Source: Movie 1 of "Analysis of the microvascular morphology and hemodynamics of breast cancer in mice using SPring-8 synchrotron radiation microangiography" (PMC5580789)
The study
The authors use synchrotron X-ray microangiography in living, anaesthetised mice to measure small-vessel structure and blood flow in normal mammary fat pads and in human breast cancer (MDAMB231) xenografts, some overexpressing NOTCH4 or treated with eribulin.

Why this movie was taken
It is the normal-tissue example (mammary fat pad, no tumour), for comparison with a tumour movie. A 0.15 ml bolus of iodine contrast agent is injected through an arterial catheter; 33.2 keV X-rays, just above the iodine K-edge, are strongly absorbed by iodine, so contrast medium appears dark. There are no fluorescent markers. Single greyscale panel, a two-dimensional projection through the tissue; frames look background-subtracted, as in the methods. A 50 µm wire outlines the study area (the two long curved lines) and is not a vessel. Ventilation was briefly stopped during imaging. 50 frames per second for 10 s, starting 1 s before injection; field stated as 5 mm × 5 mm. No printed clock or scale bar.

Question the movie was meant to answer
How does contrast medium pass through the vessels and tissue of a normal mammary fat pad over 10 s, and what do the vessels look like?

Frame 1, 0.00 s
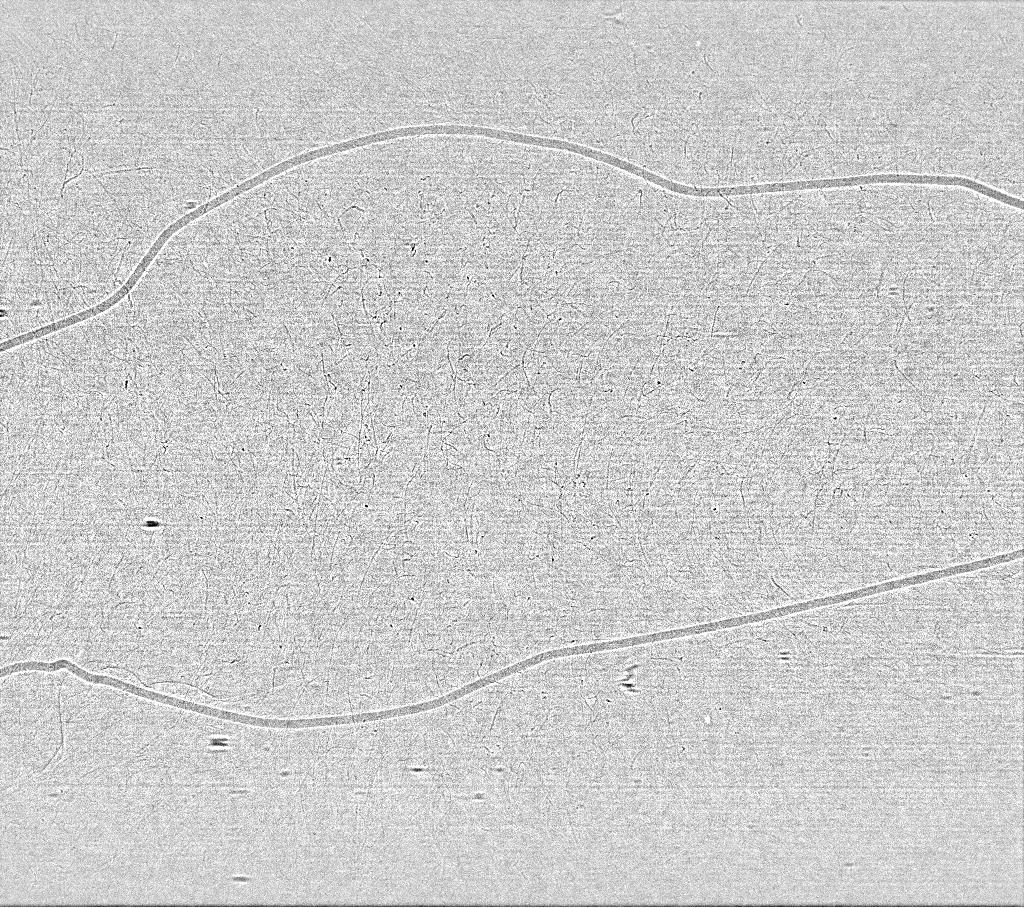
The normal mouse mammary fat pad is a bed of lipid-filled adipocytes, threaded by sparse epithelial ducts and fed by a branching blood supply. In such tissue arterioles, whose smooth muscle sets the resistance, normally divide into capillaries running between the adipocytes; there, fatty acids, oxygen and small solutes cross the endothelium before venules collect the blood. The experiment will probe this route by sending an iodine bolus in through the arteries. Iodinated agents generally stay out of cells and ride in the plasma, so the order in which vessels darken should report arterial arrival, passage through the microcirculation and venous drainage, while lingering diffuse darkening could mean capillary filling or leakage into the interstitium.

At this moment the tissue is in its baseline state, one second before injection. Blood is presumably flowing, but without iodine it absorbs X-rays much like the surrounding tissue, and no continuous, tapering arterial tree stands out between the wires. The fine, broken lines and specks scattered through the pad, and the faint branched threads just outside it, are already present, so they cannot show this bolus arriving; they are probably tissue edges, fibres or slight motion left by subtraction. Perfusion therefore cannot yet be judged.

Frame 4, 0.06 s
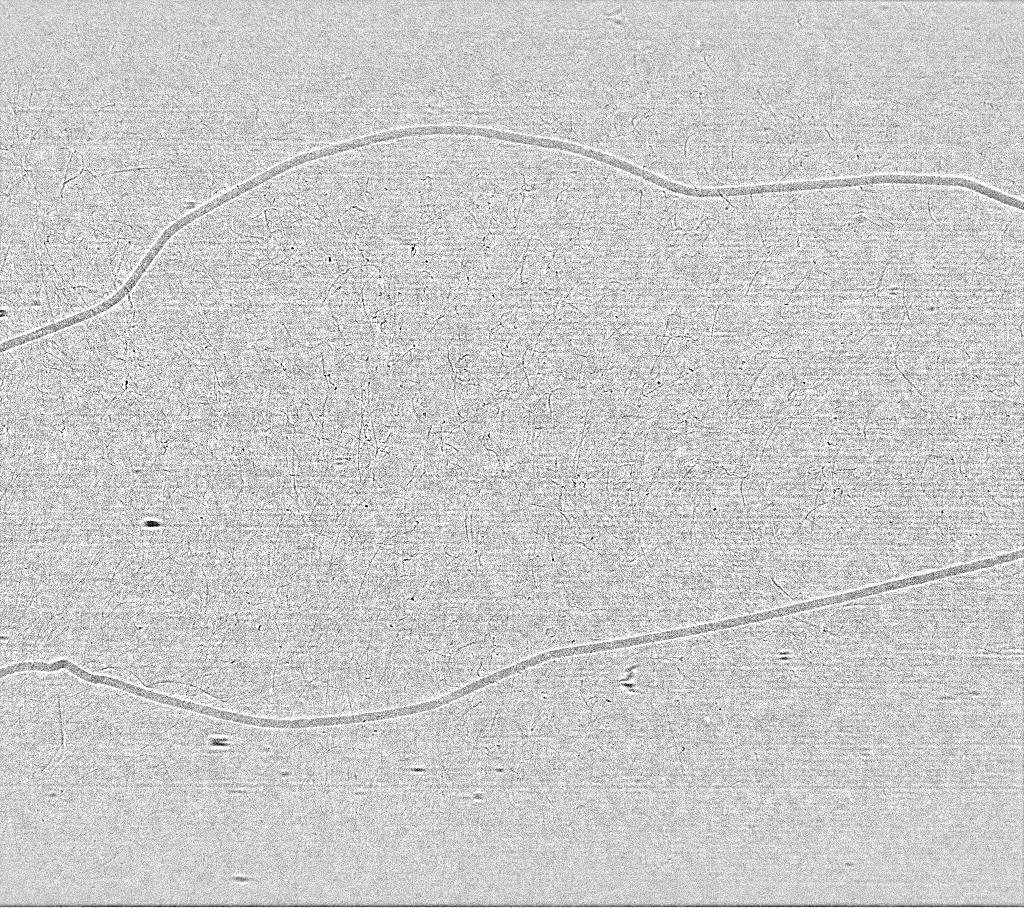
The fat pad is still in its pre-injection baseline, with no iodine yet in its blood. No vessel darkens and no front advances between the wires. The fine threads stay in place and only flicker in contrast, which fits fixed tissue structure better than any filling of vessels. The upper wire, which rests with the tissue, does change slightly: an unevenness between its two edges fades within these 60 ms, so the pad's margin has probably moved by a small fraction of the wire's width.

The interval is short for the circulation. An anaesthetised mouse's heart typically beats several times a second, so 60 ms is only part of one beat, and the end of a passing pulse could cause such a movement. Without iodine neither the pulse nor the flow of red cells and plasma gives usable contrast. Unchanged vessel contrast therefore says nothing against perfusion; it sets the reference for judging the bolus.

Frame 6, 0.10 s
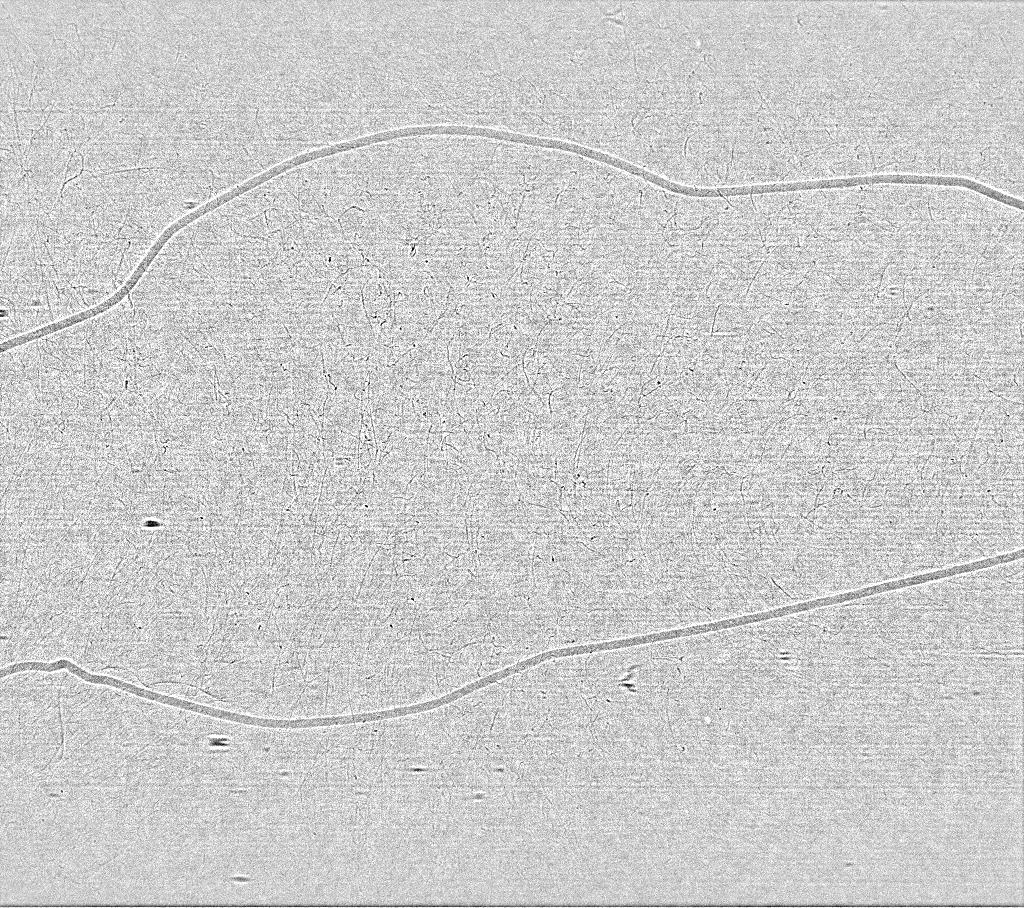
The fat pad remains at its pre-injection baseline, about 0.9 s before iodine is due to enter the arteries, and it did not visibly change over these 40 ms. No vessel darkens. The short threads and specks between the wires keep their places, and their contrast varies no more than the flicker between neighbouring frames.

The recording has so far covered only a tenth of a second, which is probably no more than part of one heartbeat. The quiet tissue here may simply lie between two pulses, so it does not show that arterial pulsation leaves this soft, adipocyte-rich bed unmoved. What will matter later is shape: a continuous dark branch appearing where none exists now would more likely mean iodinated plasma entering a vessel than tissue shifting.

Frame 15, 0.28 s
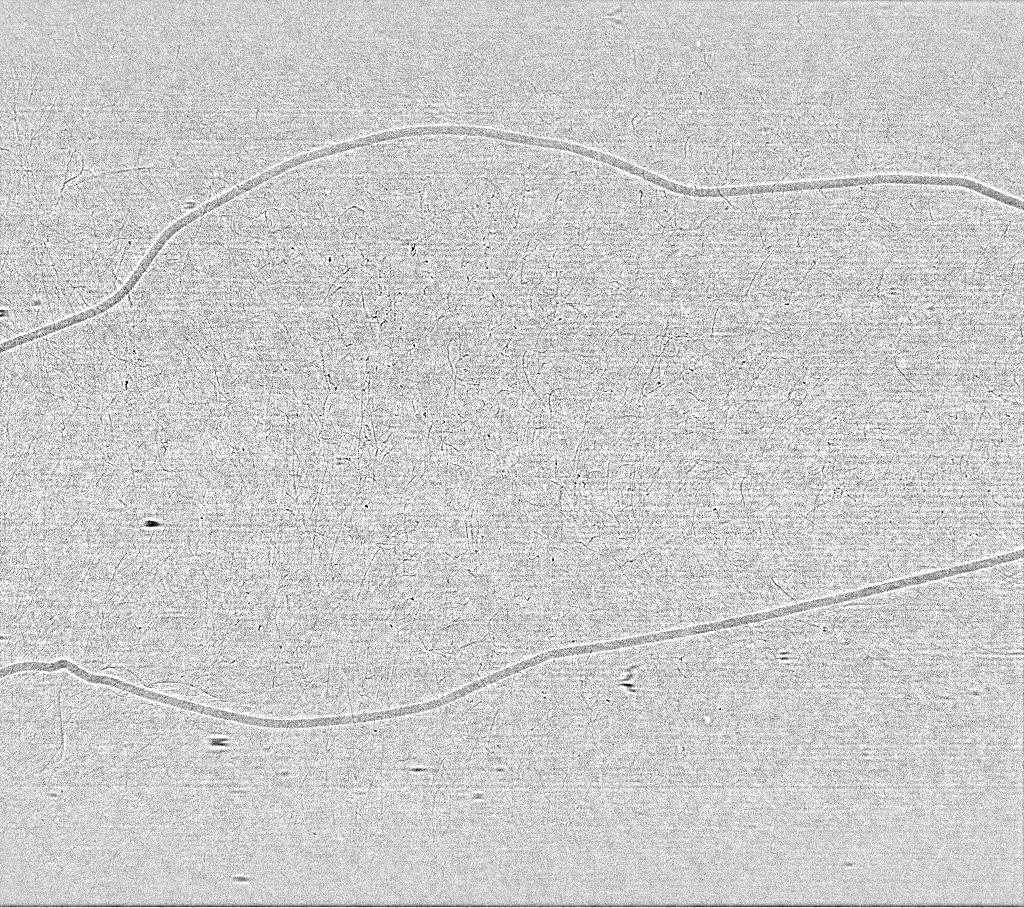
The fat pad is still in its iodine-free baseline, about 0.7 s before injection, and its vessels show no lasting change over these 180 ms. No branch darkens progressively and no front moves along a path. Individual threads between the wires, and the curved one just outside the lower wire, become clearer or fainter from frame to frame, but they do so in place and without direction, as fixed structures would.

The pad's margin is not quite still, however. The upper wire, and more weakly the lower one, shifts briefly near 0.20 s and returns, as it had in the first frames. Two such events 0.2 s apart would fit a heart beating about five times a second, slow but plausible under anaesthesia, with each arterial pulse nudging the soft tissue by a small fraction of the wire's width. Two events cannot establish a rhythm, and the threads do not follow them, so most of the thread flicker is probably noise and cannot be read as blood flow.

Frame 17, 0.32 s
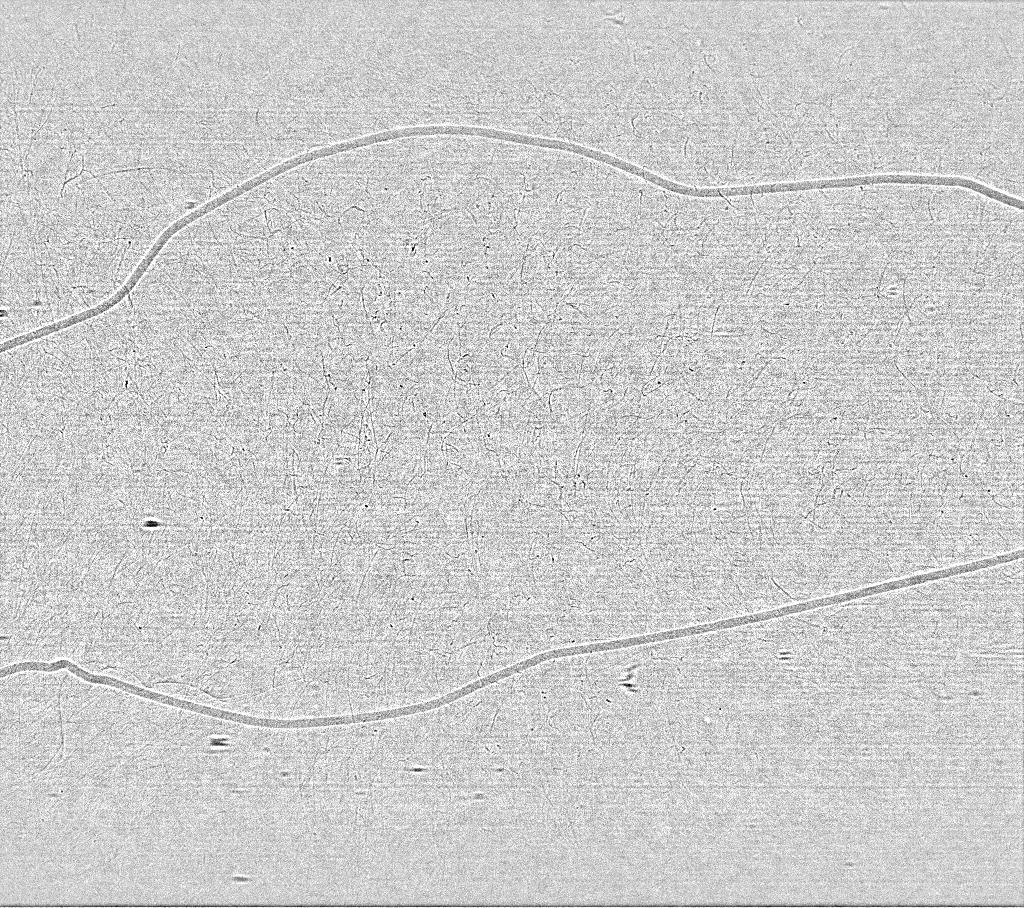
The fat pad is still in its iodine-free baseline, about 0.7 s before injection, and did not visibly change over these 40 ms. No branch darkens or lengthens. The fine threads near the upper wire and deeper in the pad hold their shape and position, varying only as much as the flicker between neighbouring frames.

The stationary wire remains clearly visible, so fixed structures have not been fully subtracted. The threads therefore need not be motion residue, as I first suggested, and some are probably real tissue boundaries. Adipocytes are packed with lipid, which absorbs and refracts X-rays differently from the watery collagen septa, ducts and vessel walls between them, so such interfaces could appear as thin lines without contrast agent. Some threads might even be walls of small vessels, but only filling along the same path after injection would support that.

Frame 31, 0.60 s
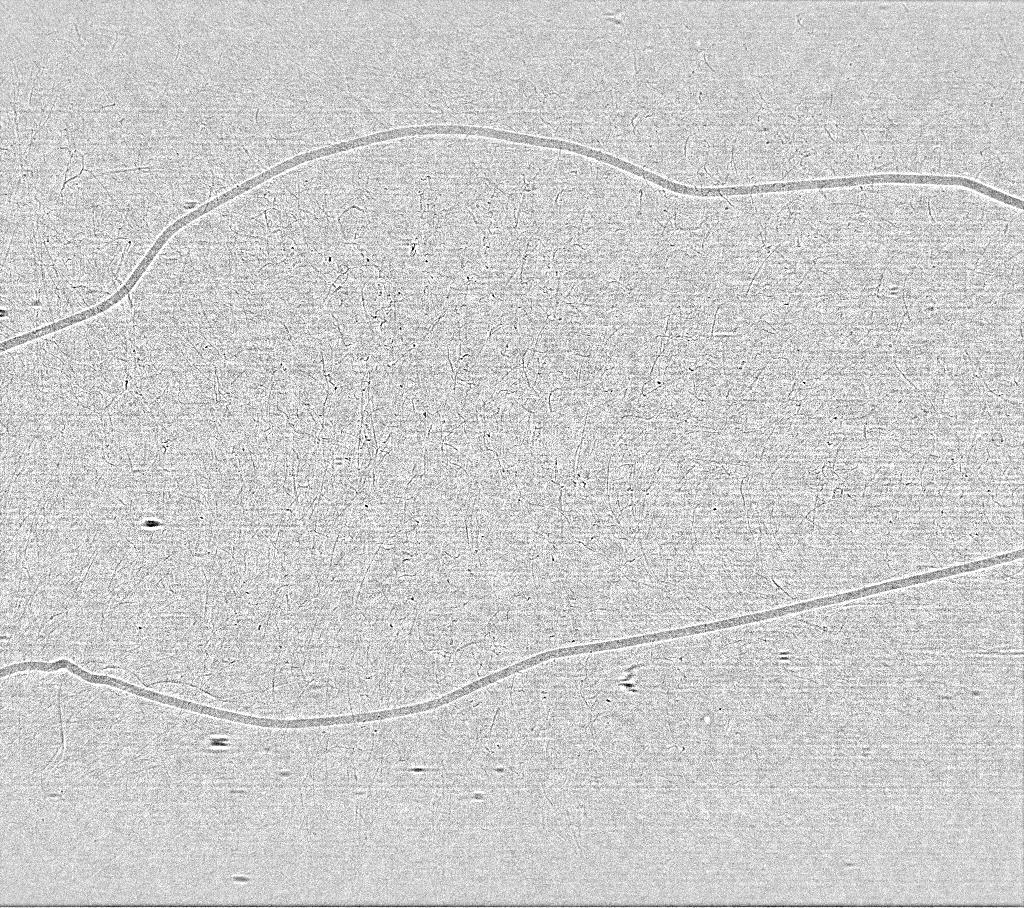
The fat pad is still in its iodine-free baseline, about 0.4 s before injection, and its vessels show no lasting change over these 280 ms. No vessel darkens, and no front advances among the adipocytes. Individual threads sharpen and fade but return to the same paths, including the curved thread just outside the lower wire and short ones deep in the pad.

The pad's margin is now moving with a regular rhythm: both wires shift slightly and return near 0.40 s and again near 0.60 s, continuing the events near 0.02 and 0.20 s. This spacing gives about five cycles per second, or 300 per minute, which is probably the heartbeat, since breathing was paused; without an ECG, vibration is not excluded. The upper margin moves more than the lower, so it may lie nearer to a pulsating artery. The threads inside the pad show no consistent movement in step with it. Slower control of flow is not tested here: in other vascular beds, arterioles' smooth muscle typically changes tone over seconds, and a small change in diameter would be hard to detect without iodine in the lumen.

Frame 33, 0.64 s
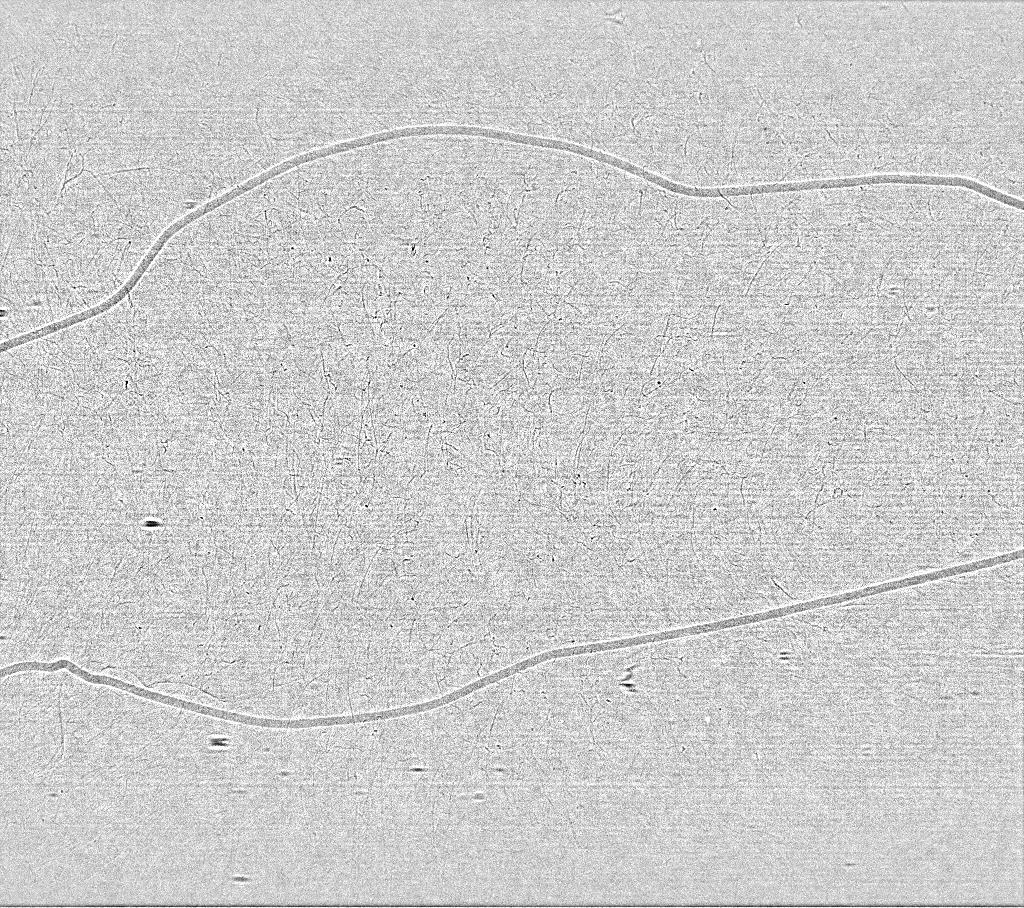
The fat pad is still in its iodine-free baseline, roughly 0.36 s before injection. No vessel darkens or lengthens over these 40 ms; the only movement is the upper wire settling back after the small pulse near 0.60 s. Several oblique threads toward the upper wire and the short thread beside the lower wire look a little crisper, but they lie on the same paths and the change is no larger than the usual flicker.

These threads also stay short and disconnected, without the parent-to-daughter branching expected of a filled arterial tree. That fits collagen septa and other boundaries among adipocytes, although unfilled vessel walls among them cannot be excluded. Blood is probably still crossing the pad, since typical capillary speeds of a fraction of a millimetre per second would carry red cells only some tens of micrometres in this time, but without iodine that movement is hidden.

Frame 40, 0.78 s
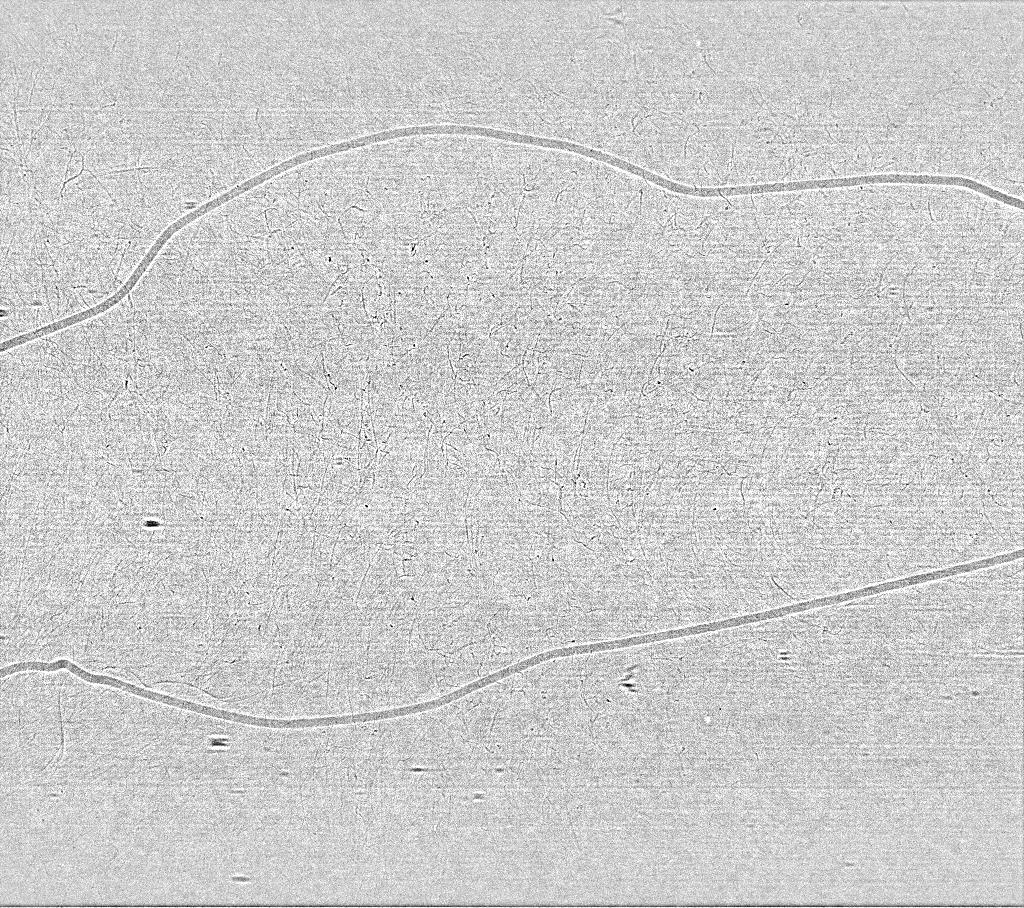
The fat pad is still in its iodine-free baseline, about 0.2 s before injection, and shows no lasting change over these 140 ms. No vessel darkens and no front advances. A pair of short, nearly parallel threads deep in the pad, above the lower wire, fades and returns in the same place, as the other threads do.

At the rhythm seen so far this interval covers about two thirds of a beat, and the next small shift of the upper wire arrives on time near 0.78 s. The arteries feeding the pad have therefore probably distended once more, moving its margin slightly. The paired threads could be the two edges of a collagen septum, a duct or a small vessel, since a wall bordering lipid-filled adipocytes can show at its edges even when its lumen carries no contrast. Their outline alone cannot decide between these. If iodinated plasma later darkens the space between them, a vessel would become the better reading.

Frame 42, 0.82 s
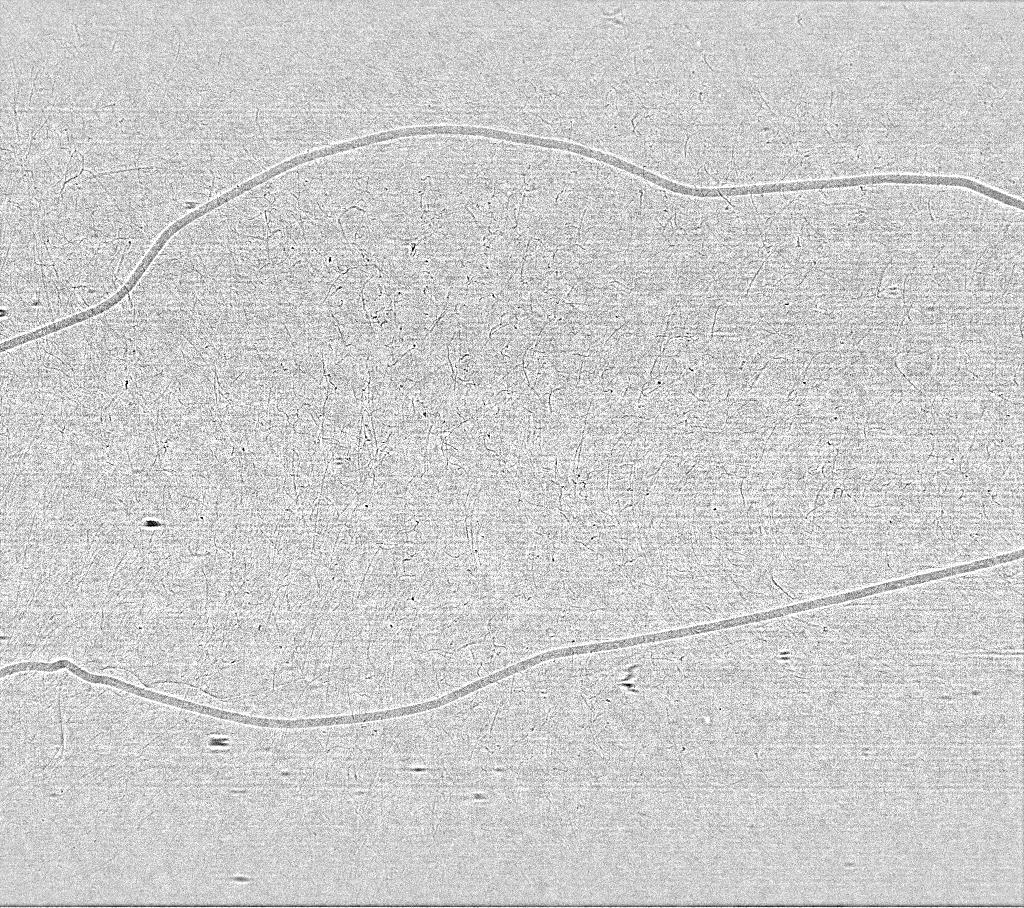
The fat pad is still in its iodine-free baseline, about 0.2 s before injection, and did not visibly change over these 40 ms. No vessel darkens or lengthens. The paired threads above the lower wire stay on the same paths, and the space between them is no darker than the surrounding tissue, so whether they border a vessel, a duct or a collagen septum remains open.

Even when injection begins, the pad need not respond at once. Iodine must first travel with arterial blood from the catheter to the pad's feeding arteries, then slow down as the flow divides among narrower branches. A short lag after 1 s would therefore probably reflect this transit rather than poor perfusion. The injected volume may also briefly raise local pressure and flow, so the earliest filling could be faster than the pad's resting circulation.

